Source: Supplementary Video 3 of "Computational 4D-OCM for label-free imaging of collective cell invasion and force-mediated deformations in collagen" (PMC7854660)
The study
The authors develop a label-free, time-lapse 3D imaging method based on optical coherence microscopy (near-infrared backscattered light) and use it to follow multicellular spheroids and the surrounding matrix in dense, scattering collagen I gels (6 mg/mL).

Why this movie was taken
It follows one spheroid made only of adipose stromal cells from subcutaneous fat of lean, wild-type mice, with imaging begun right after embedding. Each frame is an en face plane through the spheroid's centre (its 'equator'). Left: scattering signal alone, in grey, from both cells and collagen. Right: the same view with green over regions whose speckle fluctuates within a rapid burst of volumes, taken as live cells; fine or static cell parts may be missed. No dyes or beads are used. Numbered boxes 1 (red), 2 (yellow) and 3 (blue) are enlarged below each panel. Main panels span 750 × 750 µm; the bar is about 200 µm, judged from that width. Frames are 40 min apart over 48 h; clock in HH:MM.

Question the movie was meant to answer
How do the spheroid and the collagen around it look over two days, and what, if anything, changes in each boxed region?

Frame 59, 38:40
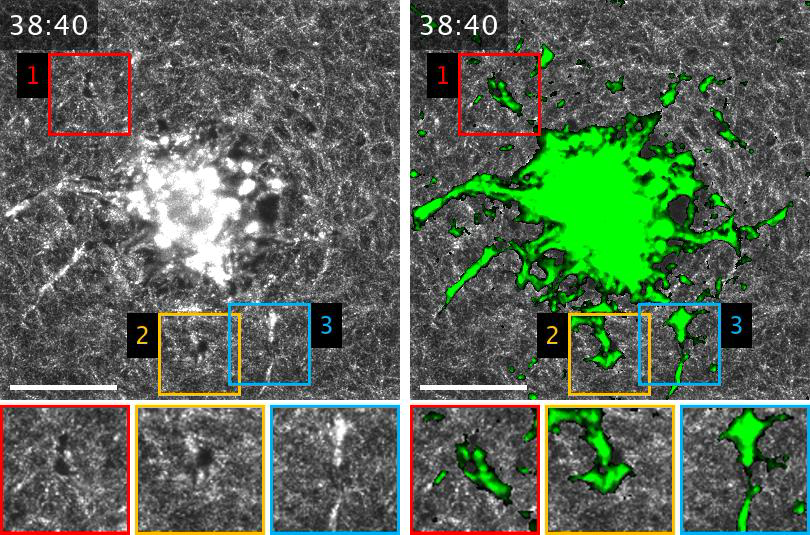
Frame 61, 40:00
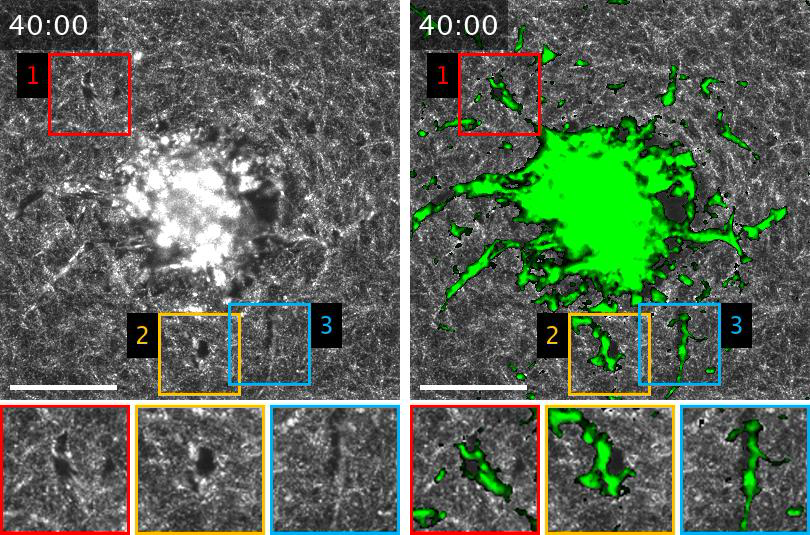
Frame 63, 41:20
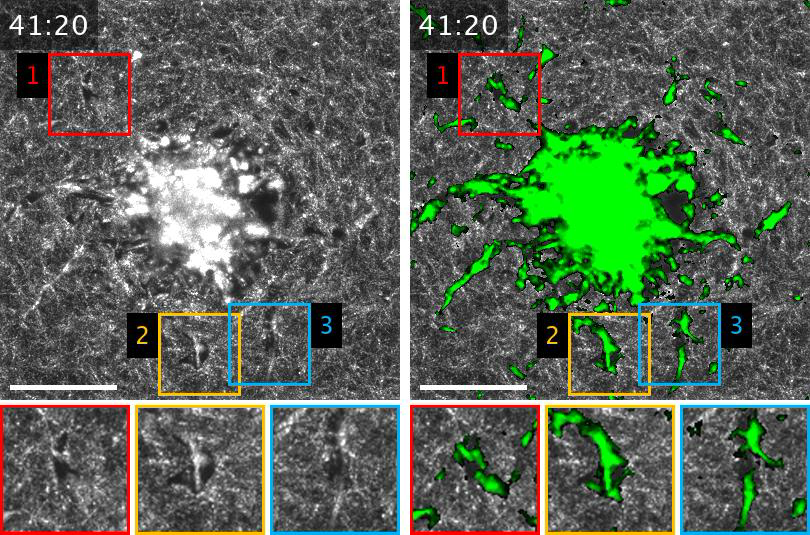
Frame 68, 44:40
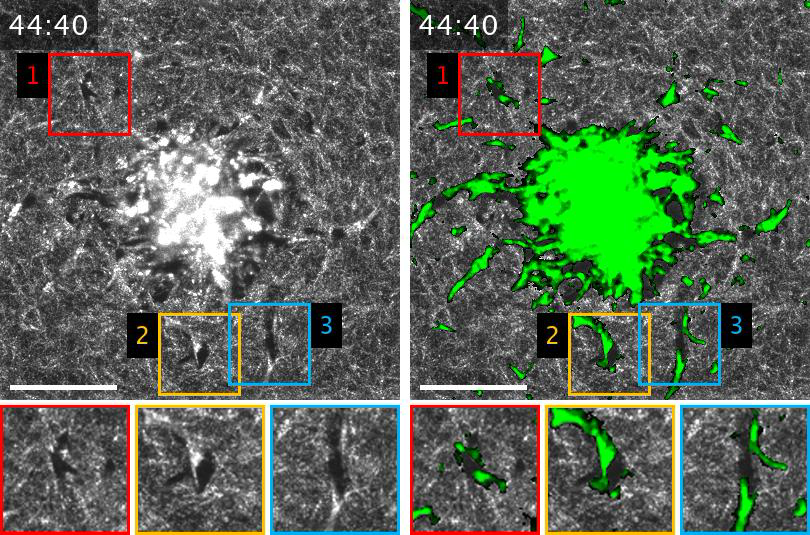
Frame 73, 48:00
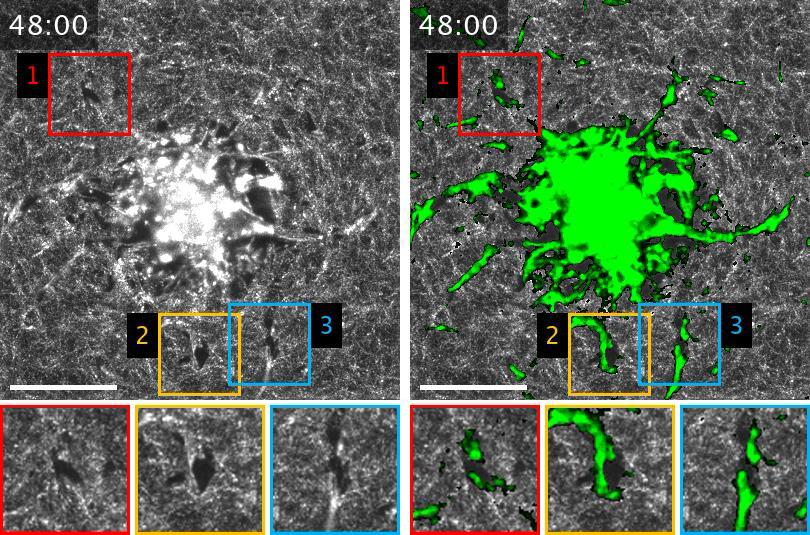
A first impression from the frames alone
A dark track lengthens along a process's old path, then a live strand grows back along it. Seen: a thin straight process spans box 3 by 36:00-37:20. A narrow dark track lies along it by 40:00, and a dark spot in the broken middle lengthens to a sharp-edged track about 15 by 90 µm by 44:40. Live signal lies to one side and at the far end. From 45:20 the outer live segment extends back along the track and meets the inner strand at 47:20, breaking again by 48:00. Established: in dense collagen, existing channels can guide later migration. Inference: the cell reuses a low-resistance path that it opened. That would be single-cell path memory seen without label, but proteolysis is not shown.

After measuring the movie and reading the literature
Cell strand re-extends beside an emptied collagen track
In one cell strand in one movie, an outer piece drew back and then grew about 30 µm along one wall of a track in the collagen that the cell itself had vacated, but a nearby emptied hole was not re-entered, so a preference for old tracks is not shown.

Three tests that the "path memory" reading needs could not be done: depth, MMP or contractility inhibition, and persistence of the track without cells. The fourth, preference for old tracks, came out mixed. What follows is one strand in one movie.

An adipose stromal cell that had spread outward through box 3 thinned into a straight process by 36:40-37:20. At 39:20-40:00 its bright inner part faded and a dark band appeared in its place, becoming a sharp track by 41-45 h. Collagen averages about 82 grey levels and the track core about 35. At its largest the track covers about 640-660 µm², with mean width 10-12 µm and row span 66-70 µm. Sampled frames do not drift by more than 0.2 px.

The track is best read as the cell's emptied footprint. In all three boxes (3 of 3), every open dark pixel lay on ground earlier labelled as cell, though only 25-30% of each box had ever been cell. Box 3 track pixels fall 99-100% in the recent footprint, against 0-39% for sideways-shifted copies. The label is smoothed, which favours overlap. How the slot was opened, by enzymes or by pushing, is untested.

The strand that "grows back" is the outer remnant of the same process and was never lost. Its mask tip withdraws about 24 µm, then advances about 30 µm by 46:40-47:20 and drops back at 48:00. Raw grey confirms the advance, but not clearly the withdrawal. The strand runs along the left wall, about 9 µm from the darkest line, and does not refill the track.

Does a cell prefer its old track? In box 3, vacated dark ground was re-entered far more than vacated collagen-filled ground (0.42 vs 0.05), weakly so in box 1 (0.11 vs 0.02), and in box 2 not at all (0.00 vs 0.09). Across the plane, matched for distance, there is no clear preference (0.111 vs 0.130; 0.077 vs 0.049). New growth did return to former cell ground in 3 of 3 boxes, which simple persistence or anchorage explains. Other movies give no confirmed repeat. A strand above or below the plane, or a dark part of the cell, remains possible.

The paper already marks the void in Fig. 3c and offers vacated space or MMP degradation. The figure skips 36-48 h, and no passage read describes the regrowth. Cells following empty tracks at this collagen density are known (PMC9110550), as is guidance within self-made cages (PMC8115695). What is left as new is a single label-free example.

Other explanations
1. Simple persistence, or anchorage to the old axis, without preference for empty space. FOR: new growth fell in the old cell footprint in 3 of 3 boxes (0.66-0.92 of new pixels; 0.14-0.23 of available area), while the share in open void was 0.36, 0.06 and 0.00 for boxes 3, 1 and 2; the strand keeps to the wall. AGAINST: box 3 alone shows 0.42 vs 0.05 re-entry. About 50%; compatible with an emptied footprint.
2. New proteolytic excavation of untouched collagen. FOR: the paper suggests MMP activity; sharp edge. AGAINST: all void ground had been cell before. Proteolysis may have opened the slot earlier; no inhibitor. About 15%.
3. Dark, weakly fluctuating part of the same cell. FOR: speckle label can miss static parts; the mask is median-smoothed. AGAINST: the same cell scattered brightly until f59. Not excluded, 15%.
4. Optical shadow of an overlying cell. FOR: the upper band is diffuse and continues above box 3. AGAINST: the lower part is sharp and very dark. About 10% for the lower part.
5. Strand runs above or below the track. One plane only; ridge 9 µm from the dark line. About 25%.
6. Mask flicker, drift or compression. Rejected for the advance (raw grey, drift 0.2 px or less); not rejected for the preceding retraction, which raw grey does not clearly show.

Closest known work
NEAREST, OPENED: PMC9110550 (passages). HT1080 cells follow laser-made empty tracks in 6 mg/mL collagen; it states that proteolytic cells leave a path matching cell size and that cells widen tracks mechanically. Same: collagen density and use of an empty track. Differs: engineered tracks, tumour cells, whole-cell migration.
PMC8115695 (opened, passages): back-and-forth motion in mammary organoid branches makes a stable collagen cage that guides further elongation and outlasts the cells. Same: self-made, persistent path. Differs: multicellular branch.
PMC7854660 (source, opened): same void, not the later growth.
PMC10729874 (opened, passages): memory of confinement within the cell, in engineered tracks.
PMC7281339 (opened, passages): streaming along the same path mentioned only.
PMC5635002 and PMC10980809: abstract openings only; irreversible collagen remodelling, and self-made versus pre-existing routes.
LEFT AS NEW: one label-free example of an outer cell remnant growing along the wall of its own emptied slot. Vascular guidance tunnel and fibroblast-led track papers, recalled from memory, were searched for and not found.

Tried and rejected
Measurements against the reading:
- Box 2: 0.00 of 209 open-void pixels re-entered (strict: 0.00 of 56, against 0.09 of vacated collagen).
- Box 1: only 0.11 of 126 strict void pixels re-entered, and 0.06 of new growth in void, while live area was falling.
- Whole plane, distance-matched: no clear preference. Without box 3 the near rate is lower in voids (0.098, CI 0.046-0.118, against 0.131).
- In f68 only 3 of 56 new corridor pixels lay in the earlier void.
- Raw grey does not clearly show the retraction.
Set aside:
- A check suggested preference because prior occupancy was not matched.
- The main-movie part of a check was invalid (label fixed the threshold at 3.3); redone in a check. A check stopped on a script error.
- Frame differences fall at 42:00-47:20 and jump at 48:00, also in one background patch, so the break in the last frame may partly be acquisition.
- Few sites (11-17 at most): a modest preference could be missed.

